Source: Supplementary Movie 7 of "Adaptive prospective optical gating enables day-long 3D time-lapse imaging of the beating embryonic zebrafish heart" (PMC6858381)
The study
The authors develop a light sheet method that uses brightfield images to trigger each fluorescence image at one chosen phase of the heartbeat, so the beating heart appears still. They apply it to heart development, injury and cell division in living zebrafish embryos.

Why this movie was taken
It is one of two macrophage movies after cardiac injury; file order points to Movie 7. A laser pulse was aimed at the ventricular apex at 72 hours post-fertilisation, and imaging began about one hour later. Green is myl7:GFP, in heart muscle cells; the laser also bleaches GFP at the injury site. Magenta is mpeg1:mCherry, in macrophages. The single panel shows maximum intensity projections of z-stacks, so depth is flattened. Stacks were taken every 3 min; the printed clock runs from 0h 57m to 10h 55m, in time after injury. The legend notes that injury affected heart rhythm. The chambers and wound are not labelled in the two frames seen. Scale bar probably 30 µm (from the related figure).

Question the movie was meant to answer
What do macrophages on and around the injured heart do over time, in position and shape?

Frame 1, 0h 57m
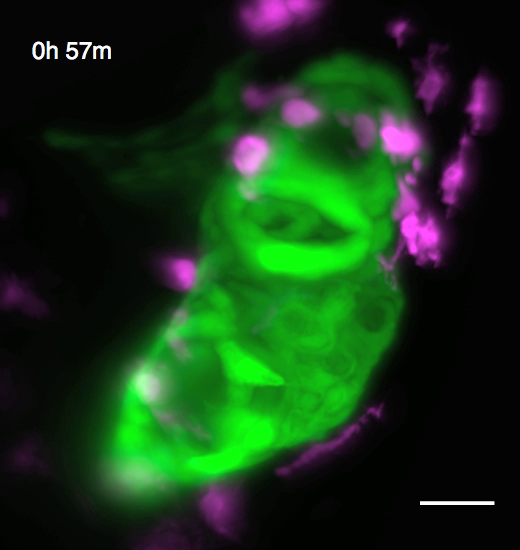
The zebrafish heart at three days is a two-chambered pump, an atrium feeding a ventricle, with a thin muscle wall around an endocardial lining. myl7:GFP marks its cardiomyocytes, whose rounded outlines tile the wall of the lower lobe, while brighter bands probably mark wall that is thicker or seen edge-on. Macrophages, marked by mpeg1:mCherry, patrol tissue by extending protrusions. In other larvae given this laser injury they gather at the damaged apex and take up muscle debris (PMC9616726). Here the question is how they move and change shape around the wound.

The upper lobe carries the best candidate for that wound: a GFP-poor patch about 30 by 20 µm, the dimmest part of the heart, beyond the bright-rimmed slit. Loss of myl7:GFP marks the lesion in this model (PMC7604347), although a dim lumen or thin wall could look similar. Rounded macrophages already sit around the patch. A cluster lies against the flank near the junction, where one cell sends thin, branched processes toward the muscle, and a long, thin cell follows the lower lobe's outer edge, perhaps flattened along the pericardium. One frame cannot separate recruits from residents, and the projection leaves contact with the heart open.

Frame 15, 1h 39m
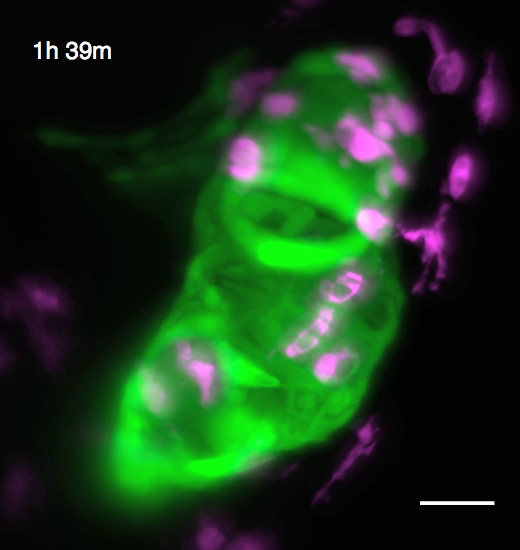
Macrophages are now accumulating over the heart itself, most of all on the upper lobe, where they rise from about a quarter to over a third of its projected area. They gather around the GFP-poor patch, which fits early recruitment if it is the wound. The patch itself grows less dark by 1h 39m; that is too fast for muscle regrowth, so swelling, closing edges or a shift in depth is likelier.

The upper lobe jumps about 7 µm toward the lower one at 1h 6m and is back by 1h 9m, probably a beat caught at another phase. Otherwise the muscle keeps its outline, so the changes come from macrophages moving. Over the lower lobe's middle, a faint cell is visible by 1h 3m and several by 1h 18m. They change from compact or ragged to stretched within minutes, as expected of cells crawling by actin-driven protrusion.

By 1h 39m, two of them have mCherry-poor compartments enclosed by bright rims. These could be phagosomes holding debris, but no uptake is visible, and vacuoles or folded edges would look similar. The branched cell beside the junction stays put, reshaping its processes, so it may be surveying from one place.

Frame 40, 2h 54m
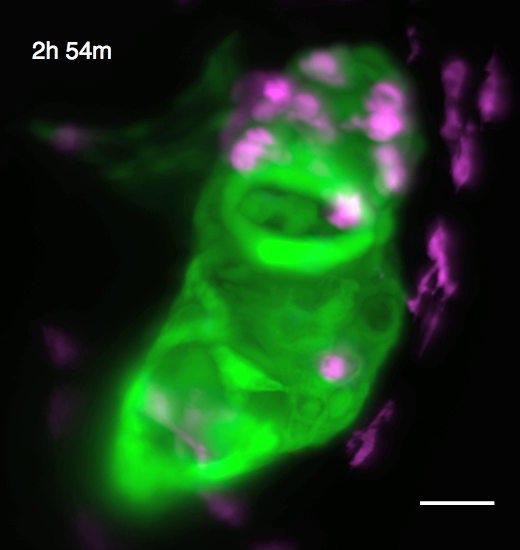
Macrophage visits to the lower lobe's middle are proving temporary: several cells overlay it at 1h 39m, but by 2h 54m only one compact cell stands out there, besides faint, thin material and a diffuse cell nearer the tip. The upper lobe behaves differently. Its macrophages cover about two-fifths of it by 1h 51m and stay, as expected if this is the wounded end.

One macrophage near the junction keeps rounded mCherry-poor compartments for some 45 min, with one still open at 2h 24m, then compacts, shrinks and is gone by 2h 54m. That persistence favours vacuoles or phagosomes over a brief fold, though no uptake is visible. The remaining compact cell hardly moves, so it may be held at one site.

Outside the heart, the branched macrophage reaches toward the muscle at 2h 15m. Elongated cells then align along that flank, perhaps guided by the pericardium. Other cells cross the slit between the bright muscle bands from 2h 36m, but the projection cannot show whether they enter it. The upper lobe shifts 4–5 µm twice, around 1h 57m and 2h 12m, and returns each time, so the lasting changes come from the cells.

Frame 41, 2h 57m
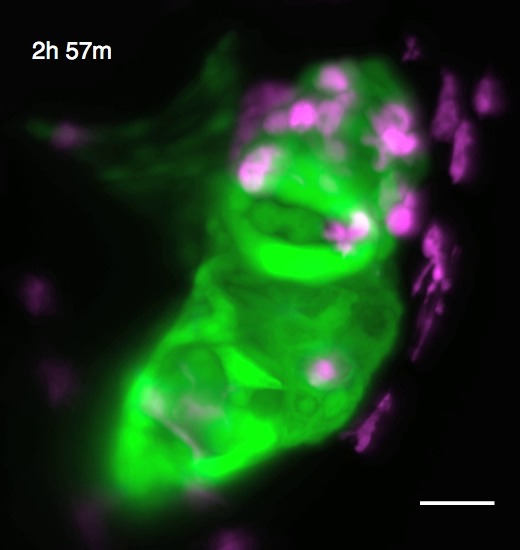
The heart carries many of its macrophages with it. The upper lobe shifts about 4 µm toward the lower one within 3 min, while the lower lobe hardly moves. Most overlying macrophages move by a similar amount, while those outside stay nearer their places. This suggests attachment to, or confinement within, the heart, though not at which layer. An altered beat probably caught the heart in a slightly different phase, as in the brief shifts of the first two hours; slow remodelling would rarely act within 3 min.

Some movement exceeds that shared shift. The macrophage at the slit changes from compact to lobed, extending protrusions across the opening, which suggests active probing, although flow could also deform it. Another rounds up farther along the flank toward the junction, probably by crawling. Above it, a macrophage surrounds an mCherry-poor compartment and extends short branches, so a phagosome or vacuole remains possible.

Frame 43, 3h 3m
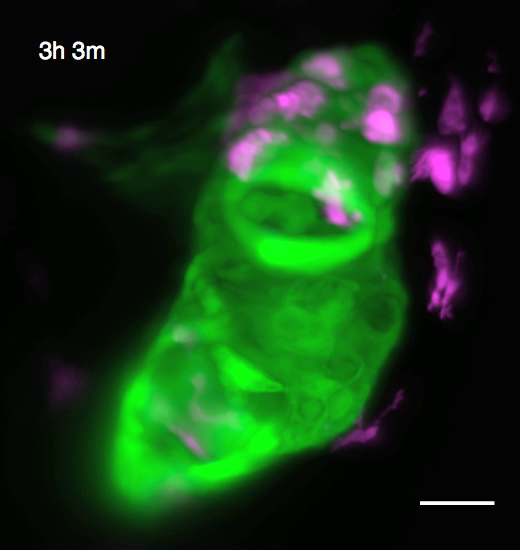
The macrophages are reshaping and relocating within minutes, while the upper lobe slides back away from the lower one. That quick reversal favours a beat-phase difference over growth.

The compact macrophage on the lower lobe, which had barely moved, disappears between 3h 0m and 3h 3m, so it was not permanently held there. It may have crawled out of the imaged depth, or detached and been swept off if it lay in the lumen.

The rounded flank macrophage has probably left the heart: by 3h 0m a similar cell sits just outside, about 20 µm away, and by 3h 3m it spreads a ruffled fan toward the muscle. The fan could be a new lamellipodium or a retracting tail.

The slit macrophage stretches, then sends branches over the adjoining muscle band, which supports active crawling. Above the junction, the supposed single macrophage now looks like two: a pale, ring-like cell and a brighter one that elongates, then rounds up. Outside, the branched cell retracts its long lower processes.

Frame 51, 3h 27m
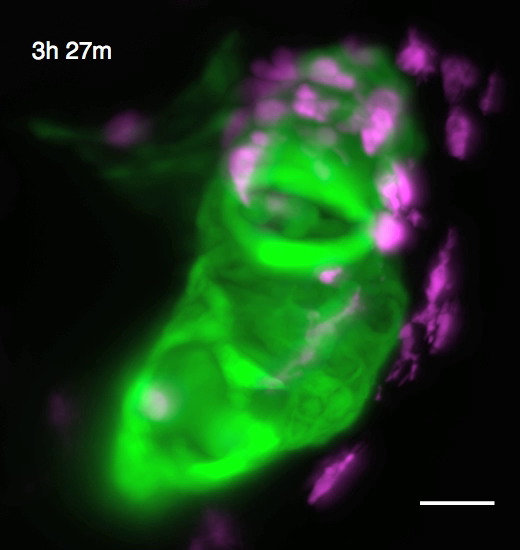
Macrophages are now gathering where the upper lobe's flank meets the end of the slit. A bright cell like the one that fanned toward the muscle touches the heart's edge by 3h 6m, so that fan was probably a leading lamellipodium and the cell's departure was brief. Below it, a ragged, branched macrophage appears at the slit's corner by 3h 12m and spreads until 3h 18m. By 3h 27m a compact cell sits there beneath a lobed one, perhaps after the branched cell rounded up, though exchange between neighbours is possible.

The slit macrophage pulls back onto the muscle band by 3h 12m and is lost by 3h 24m, perhaps joining this cluster. Diffuse mCherry in the slit lasts only minutes.

The lower lobe is being revisited: a compact macrophage holds its place from 3h 6m, while a branched one stretches to about 50 µm toward the junction, probably crawling along a surface. Such local traffic could reflect wound cues or ordinary patrol; neither is separable here.

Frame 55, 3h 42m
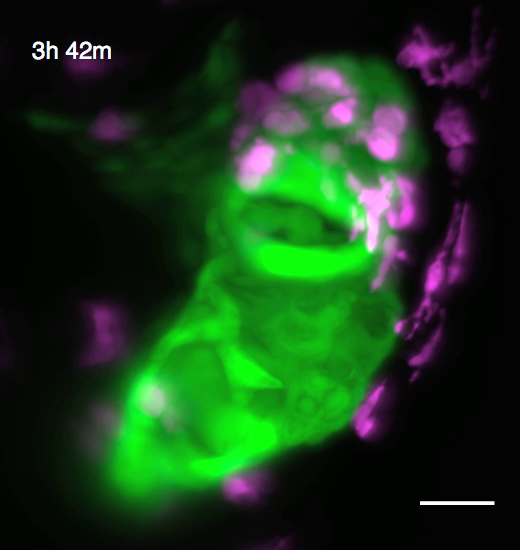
The macrophages keep trading places around the slit's corner, so the gathering there is a busy crossing point and not a settled cluster. The compact cell leaves the corner by 3h 30m as a ragged bright macrophage appears on the adjoining muscle band, perhaps the same cell spreading. That macrophage stretches along the band, sends branches upward, and by 3h 42m a branched cell spans the corner. If it is one cell, it moved about 20 µm in 12 min, a pace that fits crawling.

The long macrophage on the lower lobe shortens toward the junction, probably retracting its rear, and is no longer distinct by 3h 42m. Outside, a spindle-shaped cell follows the lower lobe's flank toward the junction, and its neighbours thin into strands, consistent with guidance along the pericardium. If the wound lies in the upper lobe, both courses lead toward it, but so few cells cannot show a shared cue.

Most upper-lobe macrophages stay compact and nearly in place apart from a shared 3 µm shift with the muscle at 3h 36m. By now they cover about half the lobe, so arrivals are being kept there.

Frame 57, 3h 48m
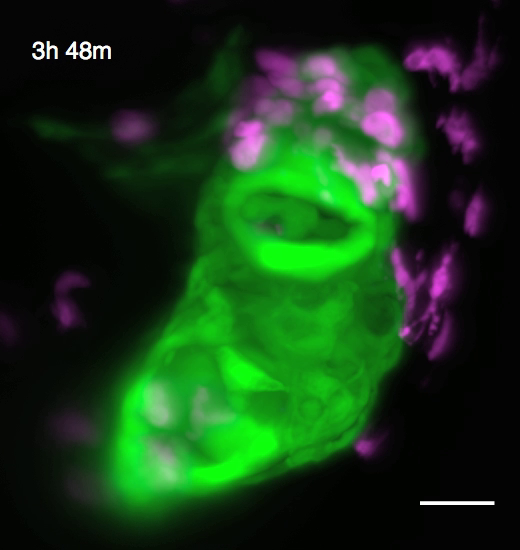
The slit's corner empties as its macrophages part in opposite directions, which supports a crossing point. The branched cell withdraws its lower process by 3h 45m, bunches into a wedge, then lies along the upper muscle band by 3h 48m, as expected when a crawling cell retracts its rear. It has joined the upper lobe's crowd. Below it, a thin macrophage slides along the flank and probably joins the strands near the junction.

The lower lobe is gaining a few cells: the compact one stays, a faint neighbour moves inward and branches, and another appears toward the tip between 3h 45m and 3h 48m. These are far from the GFP-poor patch seen at the start, so ordinary patrol is as likely as a wound response. Outside, the spindle-shaped cell shifts back toward the tip, so a steady course toward the junction does not hold.

Between 3h 45m and 3h 48m the two lobes move about 4 µm apart and upper-lobe macrophages ride with the muscle, undoing the approach at 3h 36m, probably another beat-phase difference.

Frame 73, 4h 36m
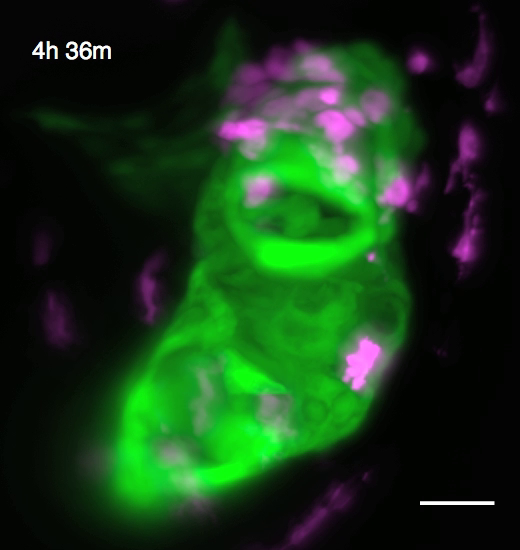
A macrophage is crawling from the upper lobe's side down onto the lower lobe, so the slit's corner acts as a route between them. A bright, branched cell occupies the corner from 3h 51m and reshapes its processes there until 4h 12m. It slips past the corner at 4h 15m, lies below the junction as a ragged body at 4h 18m, then moves along the flank until 4h 36m. It covers about 50 µm in 24 min, a pace that fits crawling, and slows toward the end. A round mCherry body about 4 µm wide stays near the corner from 4h 12m, perhaps a fragment it left behind.

Another macrophage enters the lower lobe from the opposite flank: it abuts that edge at 4h 9m, overlies the lobe by 4h 12m and reaches its middle by 4h 18m, then becomes hard to separate from paler cells. Several faint, stretched cells overlie the tip half by 4h 36m. Outside, a spindle-shaped macrophage follows the flank tipward, consistent with surface guidance.

Meanwhile about half the upper lobe stays covered and one macrophage newly overlies the slit's edge. One bright cell leaving the likely wounded lobe shows that not every macrophage there is retained.

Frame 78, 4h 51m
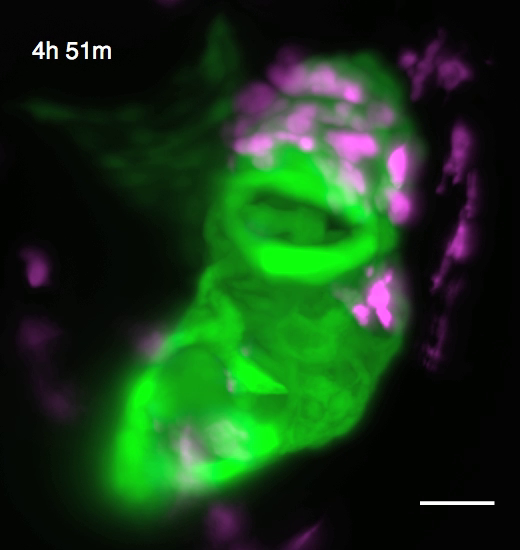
The lower lobe is receiving another macrophage from outside the heart. A cell beside its flank bends against the muscle edge by 4h 39m. A pale-cored macrophage then lies over the lobe by 4h 42m, stretches tipward by 4h 48m and nears the tip by 4h 51m. If it is one cell, it covers roughly 50 µm in 15 min, fast but plausible for crawling. The lobe's middle clears while two pale cells sit near the tip, and another macrophage reaches the flank.

The bright macrophage on the opposite flank reverses, returning about 25 µm toward the junction by alternately stretching and compacting, then branching. Its earlier descent was therefore not steady migration in one direction, and that route carries two-way traffic.

The slit-edge macrophage runs along the upper muscle band and merges with its neighbours by 4h 45m, probably by crawling, since the muscle barely moves. That joins it to the upper-lobe crowd, which now covers about 60% of the lobe, the densest yet. Sustained crowding there and passing visits elsewhere are what recruitment to a wound in the upper lobe would produce.

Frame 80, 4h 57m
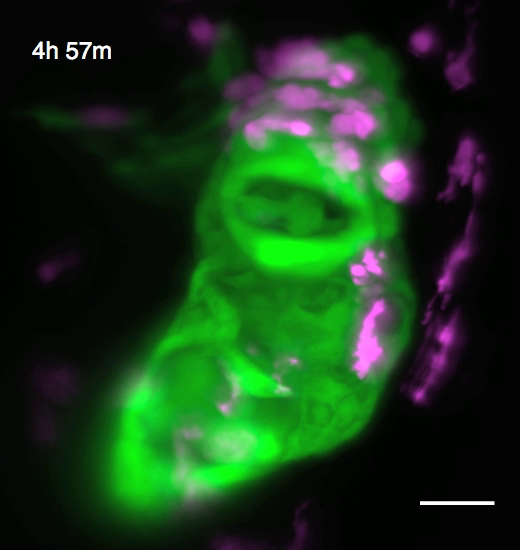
Two macrophages probably part just below the junction, again using the slit's corner as a two-way route. The bright branched cell of 4h 51m resolves by 4h 54m into a small forked body at the corner and a larger one stretching tipward, and they are separate by 4h 57m. A second cell hidden in the projection is likelier than fragmentation, since a paler body already lay beside the bright one. The larger one advances about 17 µm in 6 min while the muscle shifts only slightly the other way, so it is crawling, and the return I described was brief.

On the upper lobe's flank, two macrophages converge: one turns from spindle to transverse bar, then rounds against its neighbour. They may be in contact, but could simply overlap in depth.

Fine mCherry processes spread near the lower lobe's middle, suggesting probing, while the pale cells near the tip largely stay. Outside, a strand extends tipward by about 12 µm. Such tipward moves lead away from the upper lobe's crowd, so they look more like patrol than homing to a wound there.

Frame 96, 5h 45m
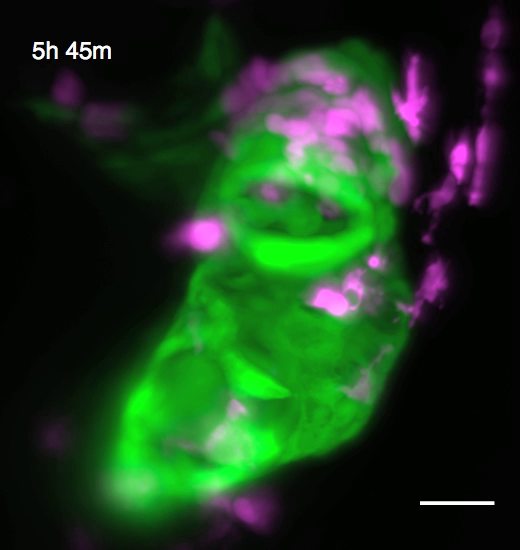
A macrophage is now staying below the slit's corner, so this site is not only the crossing point I described. The forked body there gives way to a broad bright cell by 5h 6m, and rounded mCherry-poor compartments show in this group from about 5h 9m to 5h 45m, though not always the same ones. That duration favours phagosomes or large vacuoles over passing folds, though no uptake is seen. The compact body beside it from 5h 30m could be a lobe of this cell or a second macrophage.

Its former neighbour keeps crawling tipward, covering about 45 µm by 5h 21m, then turns to the lobe's middle by 5h 24m; only thin processes remain by 5h 36m. Near the tip, pale macrophages persist throughout, the longest stay there so far, and are most extensive around 5h 24m. That lobe can therefore hold macrophages too.

One faint macrophage settles over the slit's near corner from 5h 24m, and a second overlies the slit from 5h 36m. The rounded cell on the upper lobe's flank stays compact until 5h 36m, then probably elongates along the muscle. Outside, bright macrophages arrive near that flank, so supply from surrounding tissue continues.

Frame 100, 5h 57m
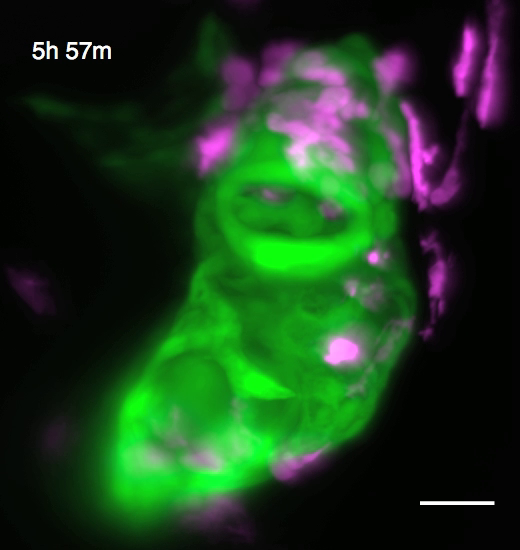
The macrophage group below the slit's corner is breaking up, so the compact body beside the vacuolated cell was a second macrophage, and my reading of a staying site was too strong. The bright one rounds up by 5h 48m, pulls free of its ring-shaped neighbour, and moves about 16 µm tipward between 5h 51m and 5h 54m. The ring fades by 5h 57m to a faint body beside the flank, and the 4 µm round body stays just under the corner. These immobile remnants could be a collapsed macrophage or pieces shed by one; digestion cannot be seen.

Elsewhere, traffic runs toward the upper lobe. A macrophage on its flank rounds up and travels about 30 µm to its far end in 9 min, at crawling pace. On the opposite flank, a rounded cell moves about 28 µm in 3 min, after a similar step before 5h 45m, then slows beside the upper lobe. Some 9 µm per minute is fast for crawling, so fluid drift may help.

Outside, a branched macrophage reaches toward the muscle, then stretches to about 40 µm along it, consistent with surface guidance. One cell moving tipward while others approach the upper lobe shows mixed traffic, not a single stream.

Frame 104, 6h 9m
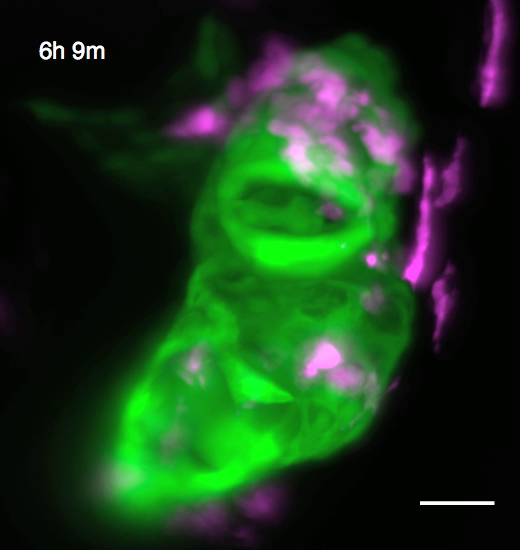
The macrophages keep reversing course, which fits patrol better than steady homing. Over the lower lobe, the bright macrophage backs toward the junction until 6h 3m, then travels about 20 µm tipward by 6h 9m, becoming lobed and meeting or overlapping a fainter cell. The muscle barely shifts, so it is probably crawling. The macrophage I followed to the upper lobe's far end also seems to return, moving some 30 µm down the flank by 6h 3m, then inward over the lobe, where it stretches; exchange with a neighbour remains possible. It thus stays within the crowded lobe.

Outside, an elongated macrophage pushes its lower end about 30 µm toward the junction, fastest at first, then straightens along the muscle edge as its side branches shorten, supporting guidance by a surface such as the pericardium.

Near the lower lobe's tip, the pale macrophages of the past hour thin out, leaving mainly one diffuse cell at the edge, so that long stay is loosening. One slit macrophage brightens at 6h 0m and is gone by 6h 6m, while its partner stays, suggesting passage through depth beside a more anchored cell.

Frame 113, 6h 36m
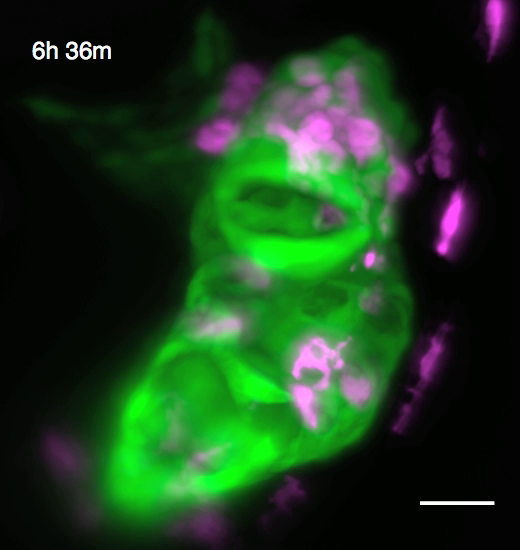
A macrophage on the lower lobe opens large mCherry-poor spaces while it probes its surroundings. The bright cell near the junction-side middle resolves into two neighbours by 6h 18m. One sends out a thin process at 6h 24m, gains mCherry-poor compartments from 6h 27m, and by 6h 36m is a branched mesh with a tipward extension. The progressive opening could be phagosomes or macropinosomes, but no cargo is seen, and gaps between spreading processes fit a branching cell equally well.

Nearer the tip, another macrophage curls, stretches to about 30 µm, then leaves only small pieces in view, while the pale patch at the tip fades. Macrophages still cover part of that half throughout, so the tip is occupied by a succession of cells. Two pale cells newly overlie the opposite flank near the junction.

Outside, the bright macrophage branches against the muscle until 6h 18m, then retreats some 35–40 µm, shortening and re-elongating away from the heart, so its surface guidance was temporary. The slit macrophage keeps its place, supporting a more anchored cell, and the muscle barely shifts.

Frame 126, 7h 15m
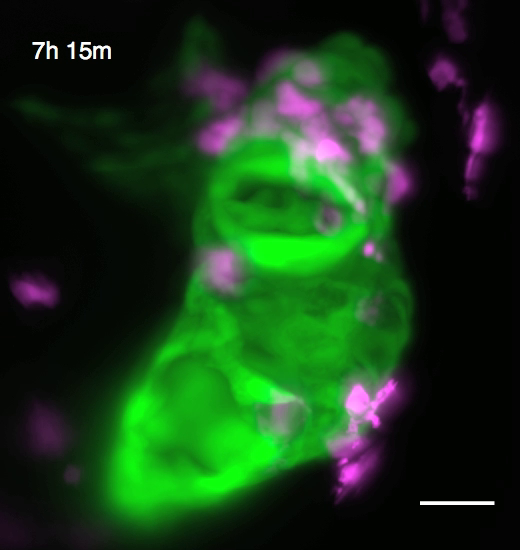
The meshlike macrophage on the lower lobe is reshaping as it crawls to the outer flank, which favours spreading processes over vacuoles. Its mesh closes up and the mCherry-poor gaps are gone by 6h 54m, then new spaces open as it branches again at 6h 57m. The cell sends a branch toward the junction at 7h 3m, and by 7h 15m it lies about 20–25 µm away at the muscle edge. Phagosomes could still have collapsed or lost contents. A strand outside that flank appears by 7h 9m and becomes a second bright, ragged cell beside it, perhaps drawn by the same local cue.

The lower lobe's tip half stays partly occupied until about 7h 0m, including one compact bright cell from 6h 42m, then nearly clears by 7h 15m, ending some two hours of changing occupancy.

The slit macrophage holds its place but changes form: by 6h 54m it curves around a rounded, mCherry-poor space, and by 7h 15m it looks ring-like, so it may enclose a large vacuole, phagosome or neighbouring cell. Along the upper muscle band, a thin process lengthens to about 20 µm after 7h 9m, probably probing. Outside, new elongated macrophages arrive beside the upper lobe, so supply continues.

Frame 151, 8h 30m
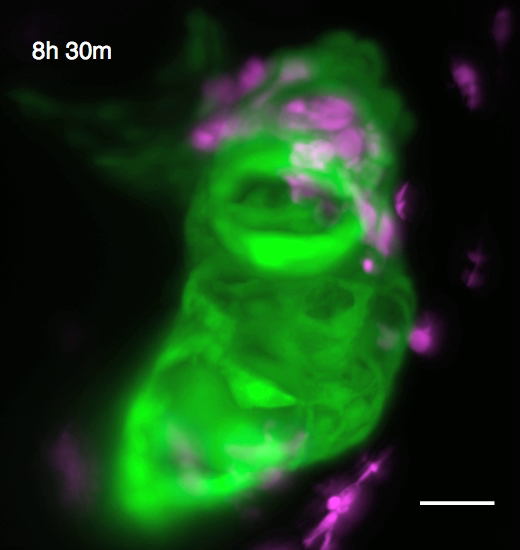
Macrophages line the slit in growing numbers, so the likely wounded end is being reorganised while other sites see passing cells. A process along the upper muscle band thickens from 7h 45m and a macrophage lies along it into the corner by 8h 3m; from 8h 9m mCherry cells also hang over the slit's upper margin. The anchored slit cell stays ring-like and looks larger. A GFP-poor round opening shows in the slit from about 8h 9m, perhaps muscle or valve-like tissue pulling apart, or a change in depth.

The lower lobe's tip half regains macrophages: branched, pale material lies there by 7h 27m, brighter cells from about 7h 54m, and several stretched cells by 8h 30m. This return is sparser than the occupancy before 7h 0m and again involves changing cells.

The two bright cells at the outer flank can no longer be told apart by 7h 27m. One pulls off the muscle by 7h 39m, then thins into a long, forked shape about 40 µm from its start, probably exploring surrounding tissue. Over the junction-side half, a blurred macrophage, if one cell, wanders 10–30 µm per 3 min with reversals before reaching the flank at 7h 54m. That suggests a loosely held cell, perhaps moved by flow, more than directed crawling.

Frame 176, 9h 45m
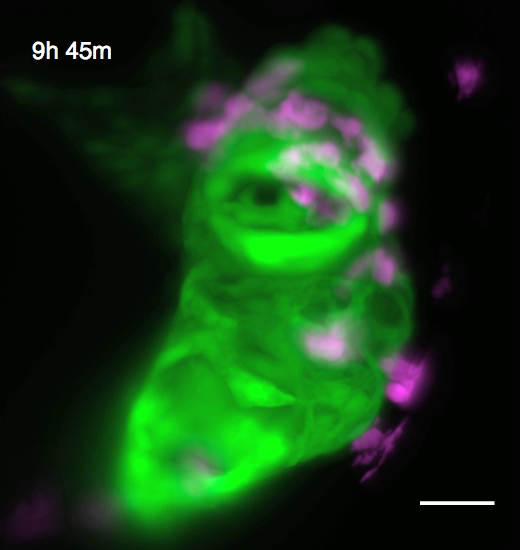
The lower lobe's tip half loses its macrophages, so the occupancy I noted at 8h 30m was temporary. The stretched cells are down to a few small bodies by 8h 42m and faint edge material by 8h 54m, while the muscle keeps its outline; they probably crawled off or left the imaged depth. Meanwhile one to three macrophages occupy the junction-side half until 9h 18m. The 4 µm body near the slit's corner, fixed since 4h 12m, is last seen at about 9h 6m, perhaps cleared by the macrophages that overlap it.

A second wave is brief: one bright, rounded macrophage overlies mid-lobe from 9h 24m, and by 9h 33m a close pair and another cell nearer the tip are present. The pair is gone by 9h 36m. The other stays near the outer flank until 9h 42m, and at 9h 45m a bright cell lies about 30 µm toward the junction.

At the outer flank, a bright macrophage stays from 9h 21m, changing from round to ragged, and a branched neighbour joins it, so the muscle edge remains a repeated contact site. Upper-lobe and slit macrophages persist, now over about two-fifths of the lobe, below the earlier peak. The opening within the slit darkens further, so the change there is lasting.

